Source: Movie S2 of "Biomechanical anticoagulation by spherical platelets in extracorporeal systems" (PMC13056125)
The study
The authors use colchicine, which blocks microtubule polymerization, to turn human platelets from discoid to spherical, and compare how the two shapes behave on surfaces and in blood-contacting devices.

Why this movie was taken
It is the spherical-platelet run of a microfluidic test; a companion movie shows untreated, discoid platelets. Healthy-donor blood is perfused through an H-shaped chip: two horizontal channels (one for blood at 4.5 µL/min, shear rate 600 s⁻¹; one flushed with PBS at 1 µL/min) joined by a vertical channel that mimics a vascular wound. The vertical and buffer channels are coated with collagen, the blood channel with BSA. The first frame is a transmitted-light colour view and the last is fluorescence. Green marks platelets; in this assay red, if shown, marks fibrin(ogen). The printed clock runs from 0 to about 17 min 14 s (last field probably frame number). The "686X 1.00" label is unexplained; there is no scale bar.

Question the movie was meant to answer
When the platelets are spherical, what happens to blood flow and to platelet and fibrin signal in the wound-like vertical channel over time?

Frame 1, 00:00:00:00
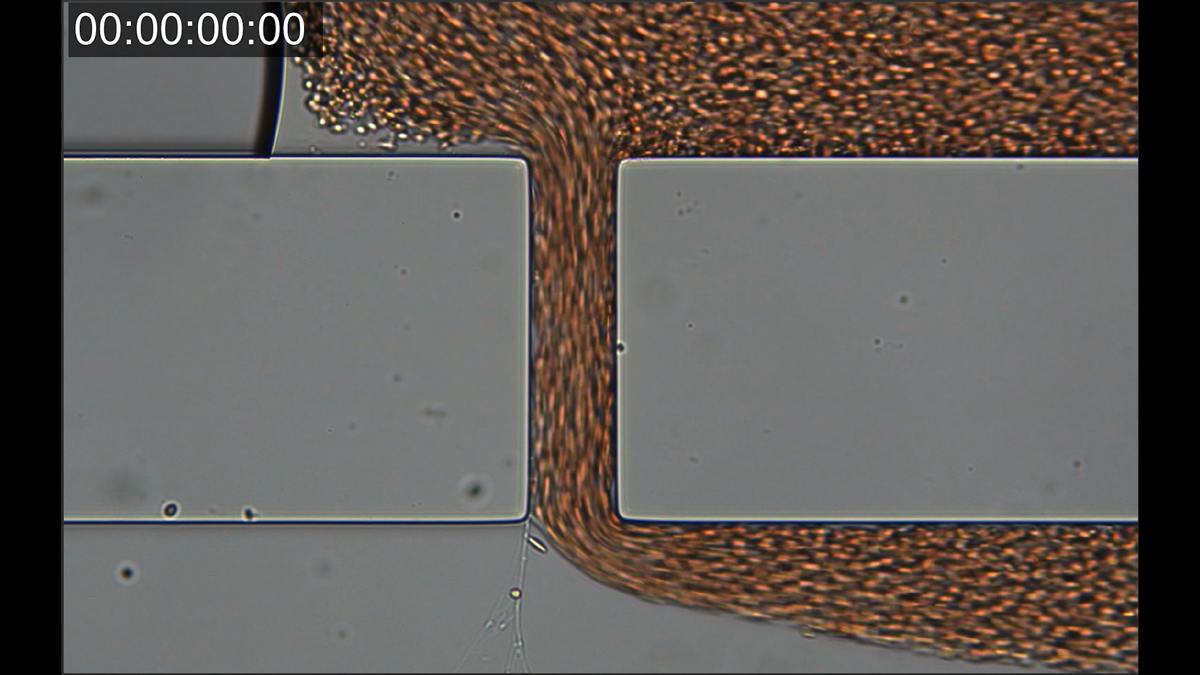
The chip reproduces a bleeding vessel. Blood enters a BSA-passivated channel and can escape through a collagen-lined side passage, the "wound", into a collagen-coated channel flushed with PBS. In flowing blood, red cells tend to crowd toward the centre and push platelets to the walls. There, exposed collagen captures platelets through von Willebrand factor, GPVI and integrin α2β1. Activated platelets then recruit more platelets and support thrombin generation, and fibrin stabilises the plug until the leak closes. Colchicine removes the microtubule ring that keeps resting platelets discoid (PMC6678703), so this run asks whether spherical platelets can still build that plug.

For now the wound is bleeding freely. Red cells, which give nearly all the contrast, fill the passage from wall to wall and blur into streaks along its axis, showing faster flow than in the grainier blood channel. They leave as a stream that hugs the near wall of the buffer channel, with a sharp laminar border against the clear PBS. A curved interface, likely trapped air, sits in one arm of the blood channel with loosely packed cells beside it, so part of that arm is blocked. No clot narrows the passage. Fine branched strands at its exit corner could be collagen fibres or early fibrin; platelets cannot be identified without fluorescence.

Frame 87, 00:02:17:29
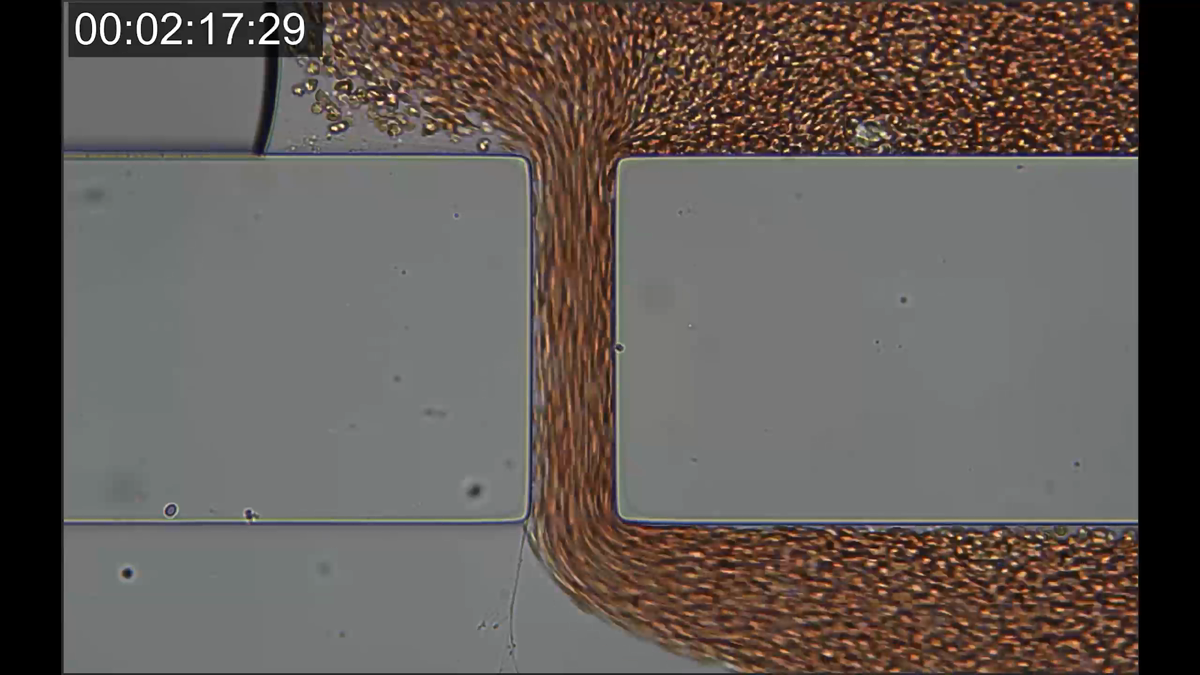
Two minutes in, the wound still bleeds freely, and blood loss is greater than in the first frame. Red cells stretch into longer streaks through the passage, and the escaping blood fills more of the buffer channel. Flow had sagged gradually from about 0:45, with streaks shortest and the outflow thinnest between about 1:20 and 1:53, then recovered within about 3 seconds. A slow decline with so sudden a recovery fits a pump or trapped-air pressure fluctuation better than a growing plug, though a small clot outside the view that broke away cannot be excluded.

The air interface has barely moved; blood is funnelling into the wound, leaving a slow pocket of clumped red cells in plasma beside the air.

Adhesion may be starting. A pale clump has been held since about 0:20 near the wall of the opposite arm of the blood channel, and small refractile bodies dot the collagen-coated wall past the exit. These could be platelets or leukocytes, but neither blocks flow. The exit strand has not thickened, which weakens the early-fibrin reading.

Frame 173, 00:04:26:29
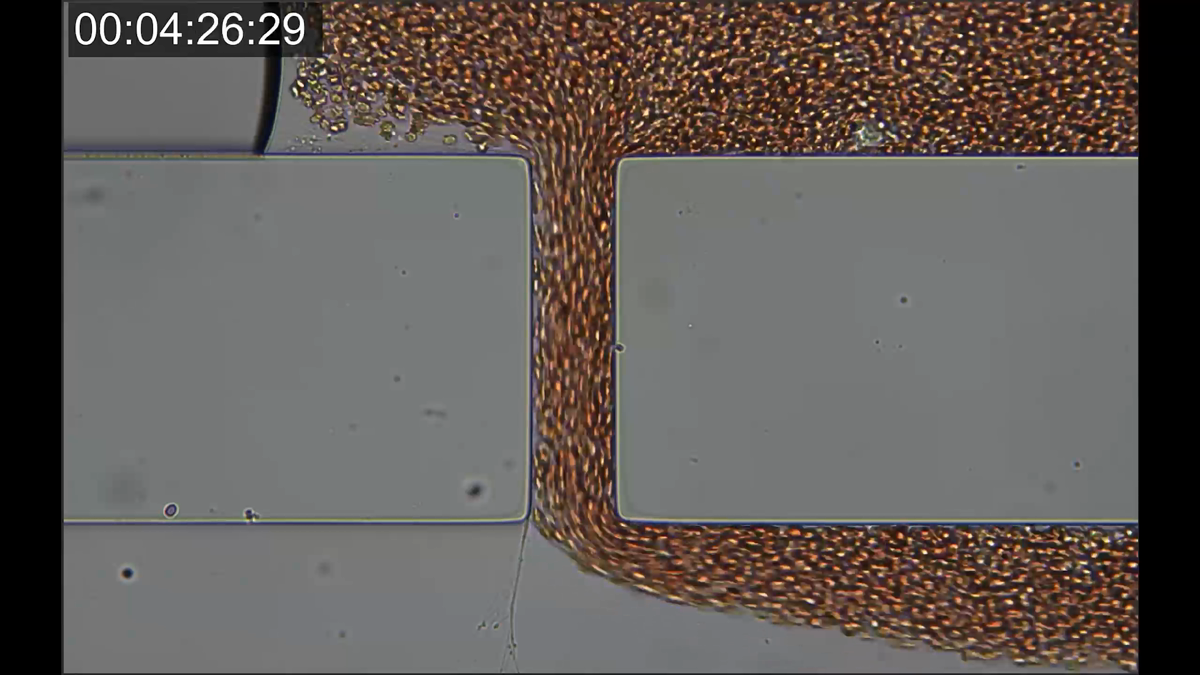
The wound is still open, but it is now bleeding more slowly. Until about 4:00 red cells kept racing through as long streaks; over the next 20 seconds or so the streaks shortened, and by now many cells in the passage are resolved singly. The escaping stream has shrunk as well, leaving PBS a larger share of the buffer channel. Because the decline builds over tens of seconds, rising resistance from platelets on collagen is possible. Yet red cells still span nearly the whole passage, with only a few pale bodies along one wall. These could be adherent platelets or just plasma gaps and passing cells.

Cells in the blood channel also look less streaked toward the junction, and the air interface has hardly moved, so blood is not visibly being diverted past the wound. Lower driving pressure, or a clot outside the view, therefore remains as plausible as early plugging, especially after the earlier sag that reversed within seconds. The unchanged exit strand gives no sign of fibrin growth.

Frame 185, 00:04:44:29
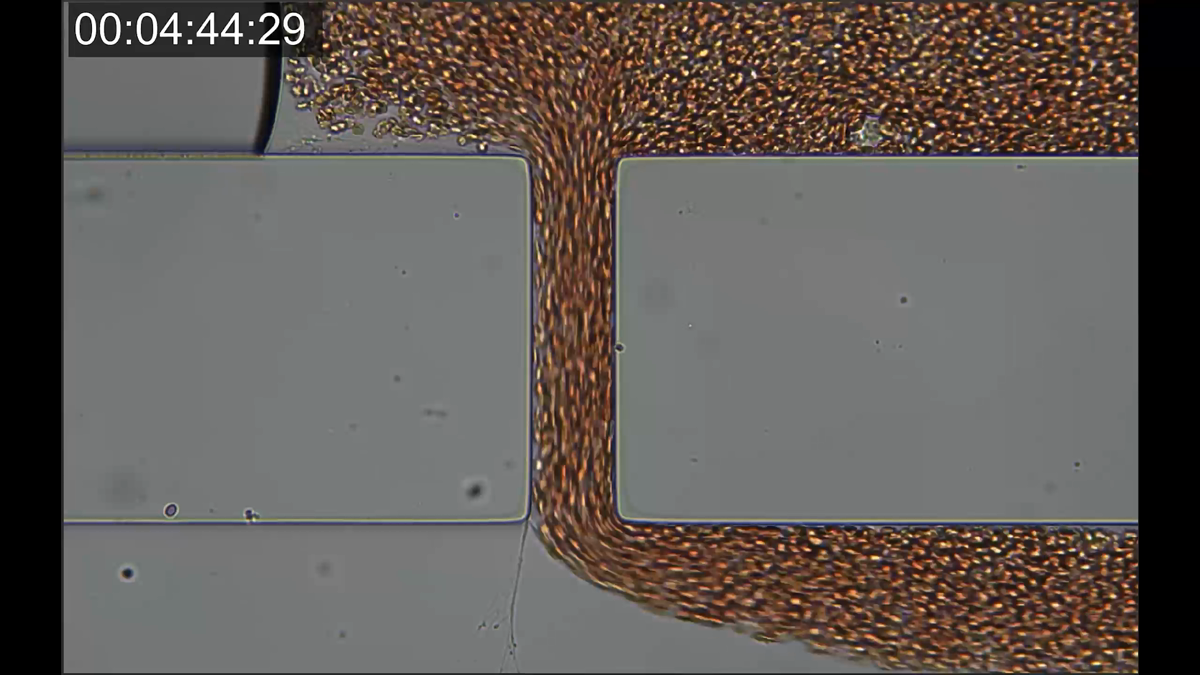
The wound is bleeding somewhat faster again, so the slowdown I described as possible early plugging has partly reversed. Flow was slowest around 4:29, when red cells in the passage were short and nearly resolved one by one. Over the next few seconds the escaping stream widened against the PBS, while the streaks lengthened only slightly. They remain well short of the racing streaks seen before 4:00.

A platelet plug on collagen should add resistance as it grows. A quick rebound therefore points to fluctuating driving pressure, although a clot breaking away outside the view is still possible. Red cells still fill the passage almost wall to wall, and the pale bodies along its wall have not built into a stable layer, so most were probably passing cells or plasma gaps.

The pale clump in the blood channel stays attached without obvious growth, and the exit strand is unchanged. Some platelets may still be adhering unseen, but they are not stopping the bleed.

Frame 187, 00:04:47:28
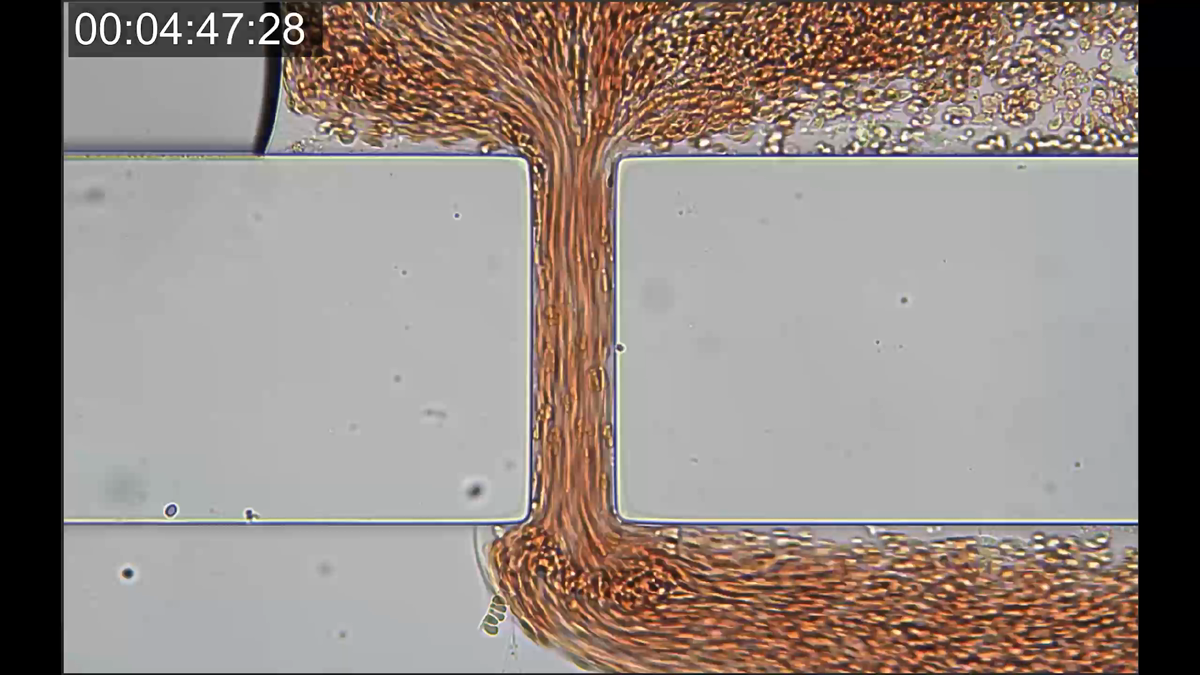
The wound is now bleeding harder, and the whole system has changed at once. The recording probably skips time here, because the illumination level and framing change together with the blood, so how fast this happened is unknown. The escaping blood bulges back against the PBS at the exit and pulls partly off the near wall farther downstream, so outflow has gained on the buffer stream. Red cells in the passage draw long streaks, although the exposure may also have changed.

In the arm opposite the trapped air, the near-wall blood has become plasma-rich, with separate and clumped red cells barely streaked, while a dense stream still converges on the passage. Settling and aggregation of red cells in slow flow could produce this, together with a shifted pressure balance.

Slower cells line the passage walls, but a fast core persists, so any adhesion leaves the wound open. The pale clump holds its place, showing firm attachment. The branched exit strand also remains in place; a new arc beside it is probably the edge where escaping plasma meets PBS. A stacked, rouleau-like group of red cells sits at the strand's side branches, probably snagged there. Shorter streaks where the outflow turns suggest a slow zone, though a hidden clot cannot be excluded.

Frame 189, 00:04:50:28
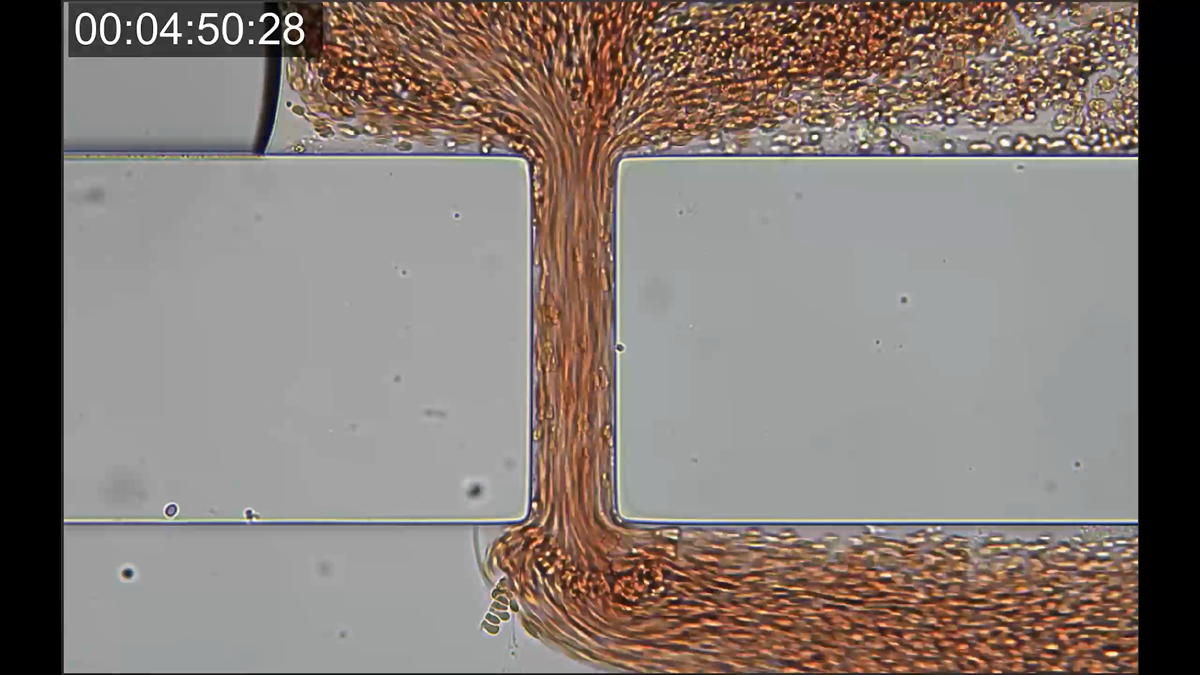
The wound keeps bleeding at about the rate it showed 3 seconds ago, so the higher flow is being sustained and has not been reversed by plugging. Red cells still pass through the passage core as long streaks, and the escaping stream holds its width against the PBS.

In the arm opposite the trapped air, red cells have moved into part of the plasma-rich pocket, leaving a smaller clear zone along the wall. This favours uneven, aggregated blood being remixed as it drains toward the wound. The pale clump stays anchored at the pocket's edge without visible growth.

Some cells beside the passage walls appear in nearly the same places in both frames, so they may be held on collagen or in very slow near-wall flow. The grainy patch where the outflow turns also persists and looks more compact, so red cells may be gathering in a slow zone or catching on adherent platelets or fibrin; fluorescence would be needed to tell. The rouleau-like group remains snagged beside the exit strand, with a few cells next to it.

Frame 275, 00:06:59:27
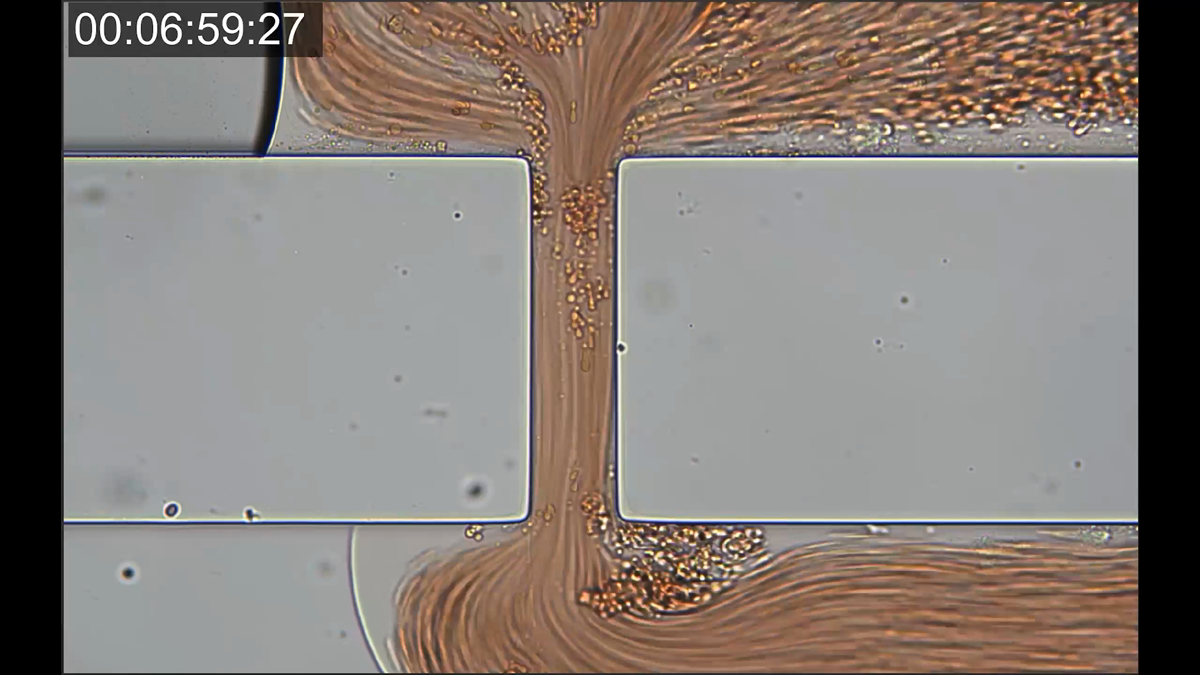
The wound is bleeding faster than at any earlier point, even as blood cells are held inside it. Flow stayed moderate until 6:05; at 6:08 red cells already blur into continuous streaks and the outflow reaches far upstream against the PBS. The framing shifts and the scene changes wholesale at that moment, so the recording probably skips time and the onset cannot be dated. Flow is faster in the blood channel too, so driving pressure probably increased, or resistance elsewhere changed.

Red cells that stay sharp amid this fast stream must be stationary or very slow. At 6:08 they already form a layer along one entrance wall, a cluster in mid-passage and loose bands at the downstream exit corner. The layer and the mid-passage cluster thin out, while some cells remain near the entrance. The exit bands compact into one mass at the corner by 6:38 and persist, with blood bending around it. Inertial eddies are unlikely in so small a channel, so this supports cells being caught, probably by platelets on collagen, perhaps with fibrin. It narrows only part of the exit.

The rouleau-like group had gone by 5:29. The branched strand it snagged on was still in place at 6:05, unthickened, before the outflow covered it, so it looks like a fixed fibre and not a growing fibrin mesh.

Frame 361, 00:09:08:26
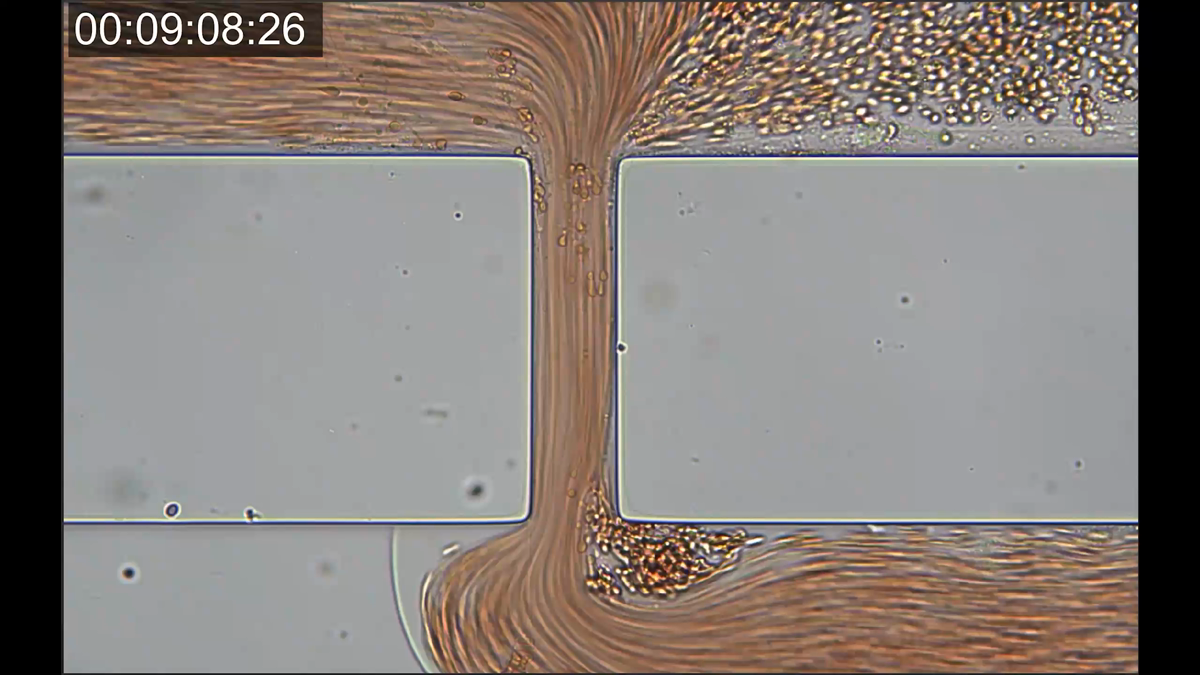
The wound still bleeds briskly, while the clot-like mass at its exit corner grows denser without closing the opening. Trapped air disappears from one arm of the blood channel: at 7:20 its interface still spans the visible arm, and at 7:23, after an apparent skip in the recording, only a rounded bubble remains. That bubble shrinks in place and is gone by 8:44, probably by dissolving into the blood. Blood there streaks straight into the passage. The cell-poor wake on the bubble's wound-facing side suggests this arm is the inlet, and the slower, plasma-rich opposite arm the outlet side.

As the bubble shrinks, the escaping stream retreats steadily from the PBS, by about a third of a passage width between 7:23 and 9:08. Changing hydraulics could explain this, but a slow rise in resistance at the wound cannot be excluded. At the corner, loosely mixed cells pack into a tight core with an edge reaching slightly into the passage. Platelets, perhaps with fibrin, probably bind these red cells; contraction or flow could compact them. Meanwhile, the cells held near the passage entrance thin out, so attachment there remains weak.

In the inlet arm, a tailed red cell and small bodies stay put in the fast stream from 7:23 onward, an early sign of tethering on the BSA-coated side.

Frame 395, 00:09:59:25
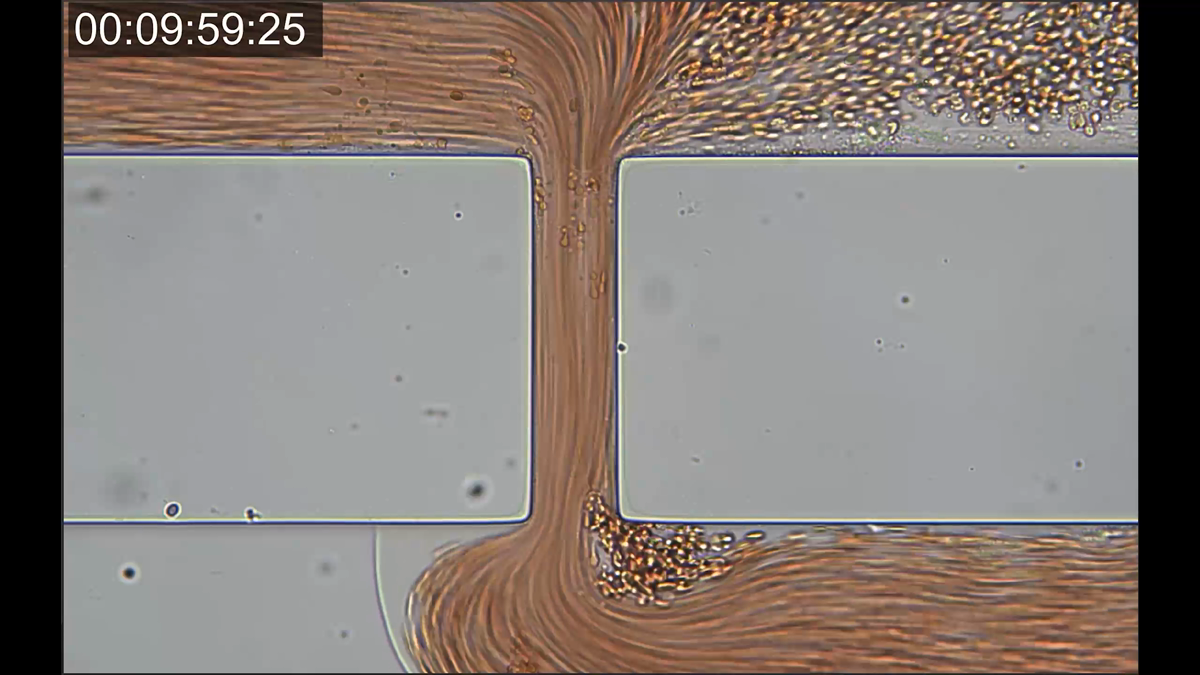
The wound is still bleeding briskly, and the spherical platelets have not built a lasting plug. Red cells remain blurred into continuous streaks through the passage. The escaping stream keeps retreating from the PBS until 9:50, by about a fifth of a passage width, which could mean slowly rising resistance or falling pressure. At 9:53 it stands about half a passage width farther upstream, so whatever slowed it has been more than undone. The framing and focus shift at that moment and time was probably skipped, so the speed of this recovery is unknown. A pressure change or loss of weakly held material would both fit.

The exit-corner mass stays in place but is rearranged at the same point. Its packed core is now looser, with more red cells separately visible and about the same footprint. This weakens my suggestion of contraction: many of these cells are probably held in a slow pocket or weakly bound by platelets, and shift as flow changes. A hidden platelet or fibrin scaffold remains possible.

Several sharp cells near the passage entrance keep nearly the same positions for the full 50 seconds despite the fast stream, so at least this subset is more firmly attached than I said. They have not recruited a visible growing layer.

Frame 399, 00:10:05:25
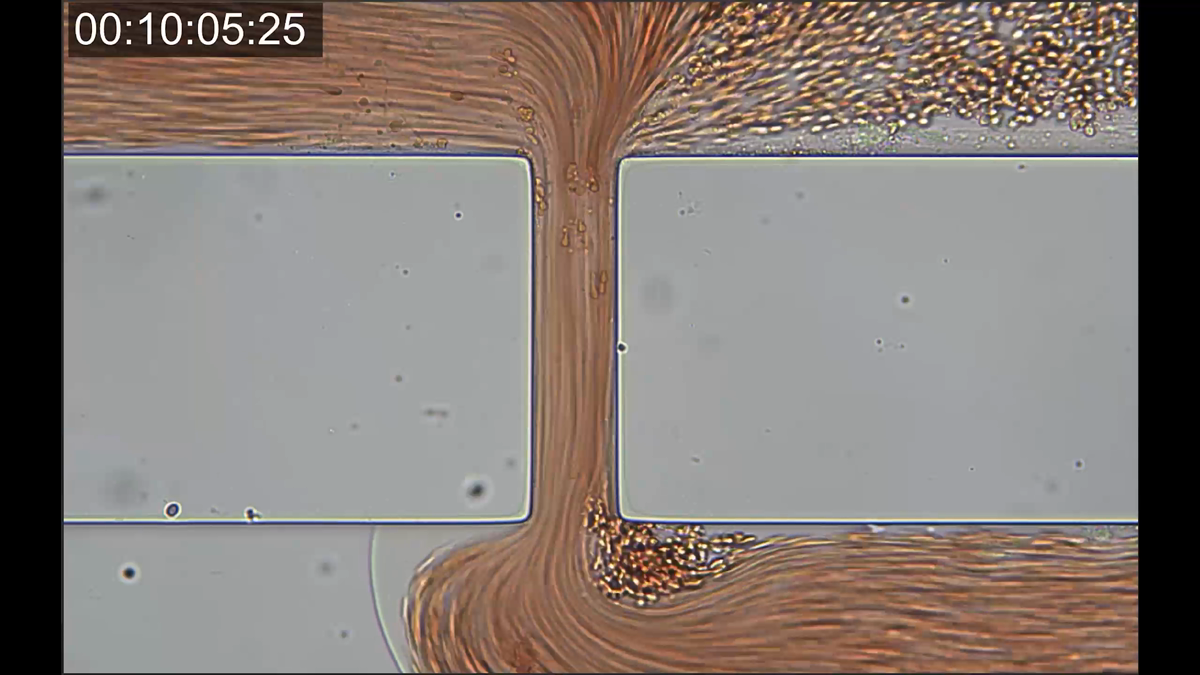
Six seconds on, the wound bleeds at essentially the same brisk rate, with no sign that spherical platelets are closing it. Red cells still stream through the passage as unbroken streaks, and the escaping blood keeps its position against the PBS.

At the exit corner, red cells pack somewhat more tightly again within about the same footprint, and the loose tail along the collagen-coated wall thins slightly. Since this mass was looser only seconds ago, its density probably follows cells jostling in a slow pocket rather than steady contraction by platelets pulling on fibrin. A few anchoring platelets could still keep it at the corner.

Most of the sharp cells near the passage entrance, and those in the fast arm of the blood channel, hold their places, confirming attachment without visible growth. In the slower arm, red-cell paths fan in toward the passage and lengthen as they approach, so both arms appear to feed the leak, and little blood seems to bypass it.

